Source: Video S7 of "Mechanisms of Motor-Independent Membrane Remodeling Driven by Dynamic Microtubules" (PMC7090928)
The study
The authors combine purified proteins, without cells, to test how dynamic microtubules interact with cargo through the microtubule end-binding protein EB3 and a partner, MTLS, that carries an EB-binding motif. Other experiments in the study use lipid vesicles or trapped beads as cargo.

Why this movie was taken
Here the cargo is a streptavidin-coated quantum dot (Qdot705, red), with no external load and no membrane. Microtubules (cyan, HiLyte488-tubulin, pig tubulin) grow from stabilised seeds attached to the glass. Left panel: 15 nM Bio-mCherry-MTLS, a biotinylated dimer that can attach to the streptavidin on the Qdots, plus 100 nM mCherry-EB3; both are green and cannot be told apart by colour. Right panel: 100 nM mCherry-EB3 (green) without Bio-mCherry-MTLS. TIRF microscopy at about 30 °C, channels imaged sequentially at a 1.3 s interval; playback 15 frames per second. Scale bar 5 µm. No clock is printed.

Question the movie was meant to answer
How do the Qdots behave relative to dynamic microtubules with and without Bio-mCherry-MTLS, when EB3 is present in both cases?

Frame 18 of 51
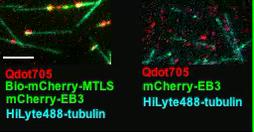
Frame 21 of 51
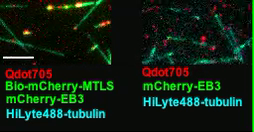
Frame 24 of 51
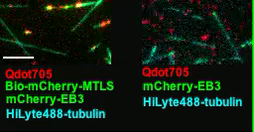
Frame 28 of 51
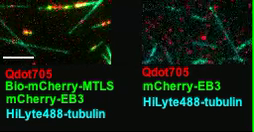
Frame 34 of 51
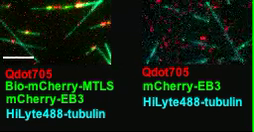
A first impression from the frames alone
Shortening repeatedly stops at a bound Qdot, and growth resumes past it. In the frames, several microtubules shorten back to or near a bound Qdot: the left filament by frame 21, the filament near the bundle's outer extension by frame 31, the low filament by frame 37, and one side of the lower-corner filament by frame 49. The stub and the low remnant later regrow past their Qdots. The simplest reading is that Qdots mark stabilised seeds. Yet the Qdot on the low filament becomes clear only around frames 12-13, after that filament was already long. An alternative (inference) is that a Qdot-MTLS cluster is itself a place where depolymerisation halts or rescue occurs, as multivalent lattice binders could hold protofilaments together.

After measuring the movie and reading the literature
Microtubules shrink back to seeds carrying quantum dots
Microtubules in this movie shrink back to spots where quantum dots sit and then regrow; for three of five filaments the spots behave like the stabilised seeds from which the microtubules grow, a fourth probably does, and one filament with a single stop stays unresolved.

A microtubule grown from a stabilised seed shrinks back to that seed after catastrophe and regrows from it (established). The question is whether Qdots here do anything to cause the stops.

Seen: eight stops on five filaments, all with a Qdot nearby. The stub returns to 26 px twice and the corner filament to 26-28 px three times; bundle, low and upper-left filaments stop once each. The stub's cluster is fixed and growth leaves both its sides.

Untested: cause. Seeds have no separate colour, and the MTLS panel gives no clean Qdot-free stop. A Qdot at 8 of 8 stops therefore cannot by itself separate 'Qdots mark seeds' from 'Qdots make stops'.

Three partial tests favour seeds. First, Qdots are not needed: without any, filaments in Video S1 return to fixed lines again and again, as in Figs. 1E and S1A, and Fig. 1E labels that line as the seed and shows EB3 on it. In the no-MTLS panel the second of two stops at one point has red near background. Second, the corner stop does not change when its red signal halves. Third, the one mobile lattice Qdot, on the upper-left filament, was passed: it was at 12.4 px and the end reached 8 px. This is one event, and the Qdot was next seen near the new end, so it may have been swept inward. Figure 7B's no-EB3 kymograph looks similar.

One measurement goes against a uniform seed account. Where seeds are visible in Fig. 7B middle, they are dark in the tubulin channel. The upper-left filament has such a dark notch beside its stop. The low remnant does not: at 6-9 px, away from the Qdot, tubulin signal is 32.5 +/- 1.6, about twice the filament's own lattice at 16.2 +/- 0.6. Its stop may be at a hidden seed, an overlap, an island, a stuck Qdot or, least securely, a Qdot cluster. The reader's own reason for doubt there, late arrival of the Qdot, is wrong: it is present in frame 1.

Why Qdots gather on seeds follows from EB preference for GMPCPP lattice (EB1 about fivefold; EB3 in Fig. 1E). The nearest precedent for Qdot-caused halting is multivalent NDC80, which slows shortening and, under load, rescues it.

The source's kymograph already shows the stub's repeated returns. For three of five filaments and six of eight stops the finding is ordinary seed behaviour with Qdots as passengers; upper-left is probably the same; the low filament is open, on one event.

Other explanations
(a) A Qdot-MTLS cluster halts depolymerisation or causes rescue. For: 8 of 8 stops have a Qdot near; low remnant looks like ordinary labelled lattice; multivalent NDC80 slows and rescues shortening. Against: Qdot-free returns; mobile Qdot passed in 1 of 1 case; in Fig. 7B bottom (no EB3) the end passes a diffusing Qdot, by eye. About 3% as a general account; about 15% for the low filament.
(b) A local GTP-like island, overlap or lattice defect that binds EB3/MTLS and also resists shrinkage. For: low remnant's brighter tubulin. Against: no independent marker; one event. About 20% for the low filament, small elsewhere.
(c) Qdots or filaments stuck to glass. For: fixed Qdots, one low-filament event. Against: two-sided growth, Qdot-free returns. About 10% for low, 2% elsewhere.
(d) Compression or duplicate frames: excluded, stops span many distinct images.

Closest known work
PMC7090928 (source, opened): same stub, same stops, without comment on Qdots and halting.
PMC2761489 (opened, passages): EB1-GFP about five times brighter on GMPCPP seeds than on extensions; same reason for EB-linked cargo on seeds; no MTLS or Qdot.
PMC3260198 (opened, passages): regrowth from GMPCPP seeds (median 27 s) and rescue at GXP islands (6 s); no EB3/MTLS.
PMC5940359 (opened, passages): nearest to the Qdot-halt idea; multivalent NDC80 slows shortening and, under trap load, stalls and rescues it. Left as new: nothing shown; only the untested possibility that an EB3/MTLS cluster did so on the low filament.
PMC13144512, PMC8798045 (abstracts only): Ska/Ndc80 and SSNA1 stabilise microtubules; different proteins.

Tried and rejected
Late Qdot arrival on the low filament: wrong, present in frame 1. My first reading that the low filament's brighter remnant looks like a seed: withdrawn, because seeds look tubulin-dark in Fig. 7B middle while this remnant is tubulin-bright. Blue is a limited seed marker where red is strong: free Qdot pixels bleed roughly 10-70% of red into blue, so stub and bundle seeds cannot be judged by blue. Low-filament edge tracking before f37 jumps 24-71 px and was not used. Searched lower-right filaments for a clean Qdot-free stop in the MTLS panel: overlapping, unreadable. In the no-MTLS panel the first stop has slightly raised red earlier (49-78 at f1-7, 17-31 at f9-13), so only the second stop counts as Qdot-free. Misplaced lines in checks were ignored. No speeds given: no clock, duplicated frames.

